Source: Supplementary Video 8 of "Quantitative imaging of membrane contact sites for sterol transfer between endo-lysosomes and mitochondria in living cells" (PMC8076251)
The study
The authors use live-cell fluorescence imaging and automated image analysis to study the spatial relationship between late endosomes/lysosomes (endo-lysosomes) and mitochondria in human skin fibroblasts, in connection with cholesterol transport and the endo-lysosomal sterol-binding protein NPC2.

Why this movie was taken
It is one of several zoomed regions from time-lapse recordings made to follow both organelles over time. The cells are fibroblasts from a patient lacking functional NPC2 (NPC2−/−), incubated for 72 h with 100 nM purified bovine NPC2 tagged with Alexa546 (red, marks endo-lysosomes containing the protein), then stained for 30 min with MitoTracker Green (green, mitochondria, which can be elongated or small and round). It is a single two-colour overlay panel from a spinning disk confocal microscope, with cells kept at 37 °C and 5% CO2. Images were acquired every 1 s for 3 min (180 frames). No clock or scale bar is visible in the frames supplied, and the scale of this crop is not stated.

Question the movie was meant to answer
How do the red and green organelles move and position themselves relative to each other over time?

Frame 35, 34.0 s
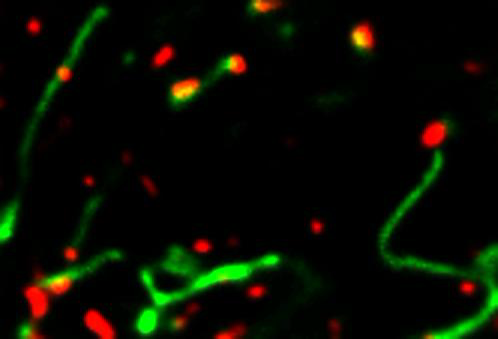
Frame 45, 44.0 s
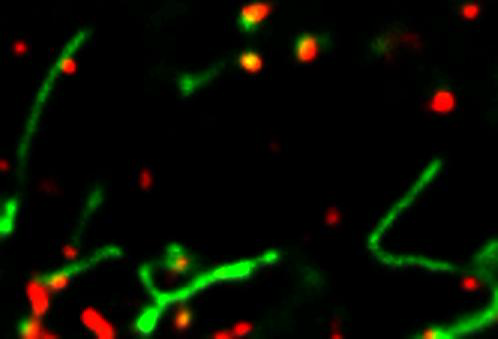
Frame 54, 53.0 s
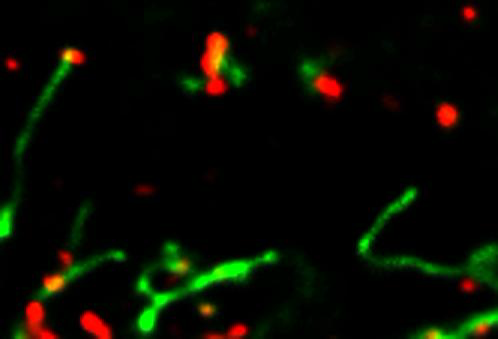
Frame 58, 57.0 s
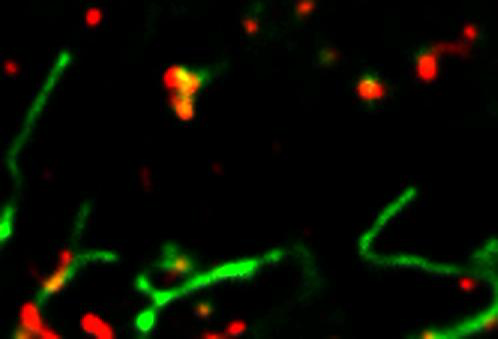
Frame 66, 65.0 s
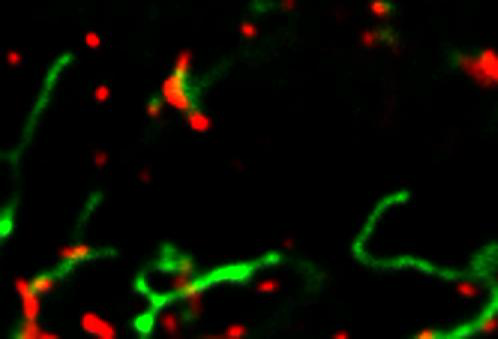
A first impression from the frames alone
The hooked mitochondrion extends three times to nearly the same cytoplasmic site, with an endo-lysosome there each time. Frames: the arm reaches out at about 34-36 s, 136-143 s and 172-174 s. Each time it ends in almost the same small region with an endo-lysosome at or just beyond its tip. Between these episodes it shortens, while its sharp bend stays nearly fixed. The third reach includes the detached fragment re-contacting the stump. The notes treat these as three separate events. Inference: both organelles may use one persistent microtubule or ER track that ends at a parking site for endo-lysosomes, and the fixed bend may be an anchor or a track crossing. A shared track would produce repeated meetings, and even apparent towing, without any tether. At 18-31 s the tip advanced with no endo-lysosome on it, which supports the track reading.

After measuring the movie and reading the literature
A mitochondrion's arm stretches to meet endo-lysosomes
One bent mitochondrion stretches its free arm far out three times in three minutes and touches a large endo-lysosome in two of them, but the landing spots are no closer together than the arm's steady direction would give, so they do not point to a special meeting site.

A hooked mitochondrion at the right of this movie lengthens its free arm well beyond its usual 55-95 px three times: at 31-45 s, 135-144 s and 172-174 s. These episodes survive correction for drift and bleaching. They are not three equal reaches. The third is a fragment, broken off at about 145 s, briefly rejoining the stump.

The claim of an endo-lysosome there each time needs narrowing. A large one touches the tip in 2 of 3 excursions above 100 px, and in 2 of 5 above 90 px. In the third reach only a small dim vesicle is at the tip. At 25-26 s the arm lengthens with nothing red nearby. Within frames above 100 px, a large endo-lysosome is within 10 px of the tip 57% of the time against 2% otherwise, and no time shift matches that. The excess shrinks at lower cut-offs, where up to 3.5% of shifts match it. In Video 7, the only other tube measured, length and contact were unrelated.

The end points lie 6-28 px apart, about 0.25-1.1 µm. The arm keeps almost one heading throughout (SD 3.8 degrees), and arms of the same length drawn from that spread land as close together or closer in 82% of trials. No special destination is needed, though three points give little power. The supposed parking site sits on the edge of a wide busy zone and is at the 83rd percentile of the field. The path to it is used by endo-lysosomes about as much as random strips, rising only moderately at its outer end. The bend is not a fixed anchor: it shifts 6-14 px on each reach, although shifts that large are only marginally unusual.

The order of events differs. At 31-35 s the tip advances before contact while the endo-lysosome approaches from the other side, then stays as the arm retracts. At 138-150 s the tip docks on a cluster, the arm breaks, and the fragment leaves with it. Tracks, motors and tethers are unlabelled, so every cause is untested.

The source paper already suggests one shared track for a tip and an endo-lysosome in Video 6. Fig S8 shows this region, and Figs 7-10 analyse contacts, without mentioning this arm's reaches. Tube extension and retraction on microtubules, and pulling followed by breakage, are known. What remains is one further example, in one arm of one mitochondrion.

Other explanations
1. One persistent shared track ending at an endo-lysosome parking site (first reader; about 15%).
For: steady heading, opposed approach in 1 reach, extension without an endo-lysosome at 25-26 s.
Against: end points no tighter than heading alone gives. The path is not specially used: red occupancy in matched random strips is equalled at the 31st-50th percentile for 60-85 px from the bend, the 58th-68th for 85-110 px and the 77th-84th for 110-135 px. The site is at the 83rd percentile for large endo-lysosomes (21% of frames against a mean of 10%), on the lower edge of a wide zone whose peak is further out. Nothing here excludes a track, because it is unlabelled.

2. The endo-lysosome tows the tip (about 10%). For: fragment leaving with the cluster, 1 of 3. Against: advance before contact in the first reach; no large one at the tip in the third.

3. Chance overlap in projection (about 10%). Against: time-shift and rotation controls. For: only 2 episodes, a cut-off chosen after the fact, and no link in Video 7.

4. Drift, bleaching or display artefact: rejected; extensions survive both corrections.

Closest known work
PMC8076251 (source, opened) is nearest: tip and endo-lysosome drawn along one track, and transient tip contacts. Left as new: only that one arm lengthened three times within 3 min with large endo-lysosome contact in 2 of 3.

PMC7478960 (opened, passages read): thin mitochondrial tubes rapidly extended and retracted by KIF5B along microtubules. Same motion; no endo-lysosome meeting in the passages read.

PMC10998583 (opened, passages read): tensile force pulls out tubes that then break off, and it cites motors or hitchhiked organelles as sources of pull. Resembles the 135-145 s stretch and break; force was not measured here.

PMC10215794 (review, opened, passages read): extension and retraction on microtubules, including as a way to explore surroundings and contact organelles.

PMC9437119 (opened, only the opening returned): mitochondria-lysosome contacts in lysosomal untethering. PMC5670236 (opened, no relevant passage returned). PMC8429648 (abstract only): lysosomes recruited to mitochondrial division sites.

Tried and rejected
First tracer lost the arm through bleaching; replaced. The replacement still splits the arm at faint necks (e.g. 137 and 139 s), so length flickers in the second reach.

An earlier argument that endo-lysosomes avoid the inner tip path was withdrawn: against matched random strips its occupancy is ordinary.

Site tighter than geometry: tested, not supported. Bend position against arm length overall: no correlation (rho 0.03), weak after high-pass (0.23). Base-arm length was too noisy to separate sliding round the bend from elongation. Link between length and contact in Video 7: not found.

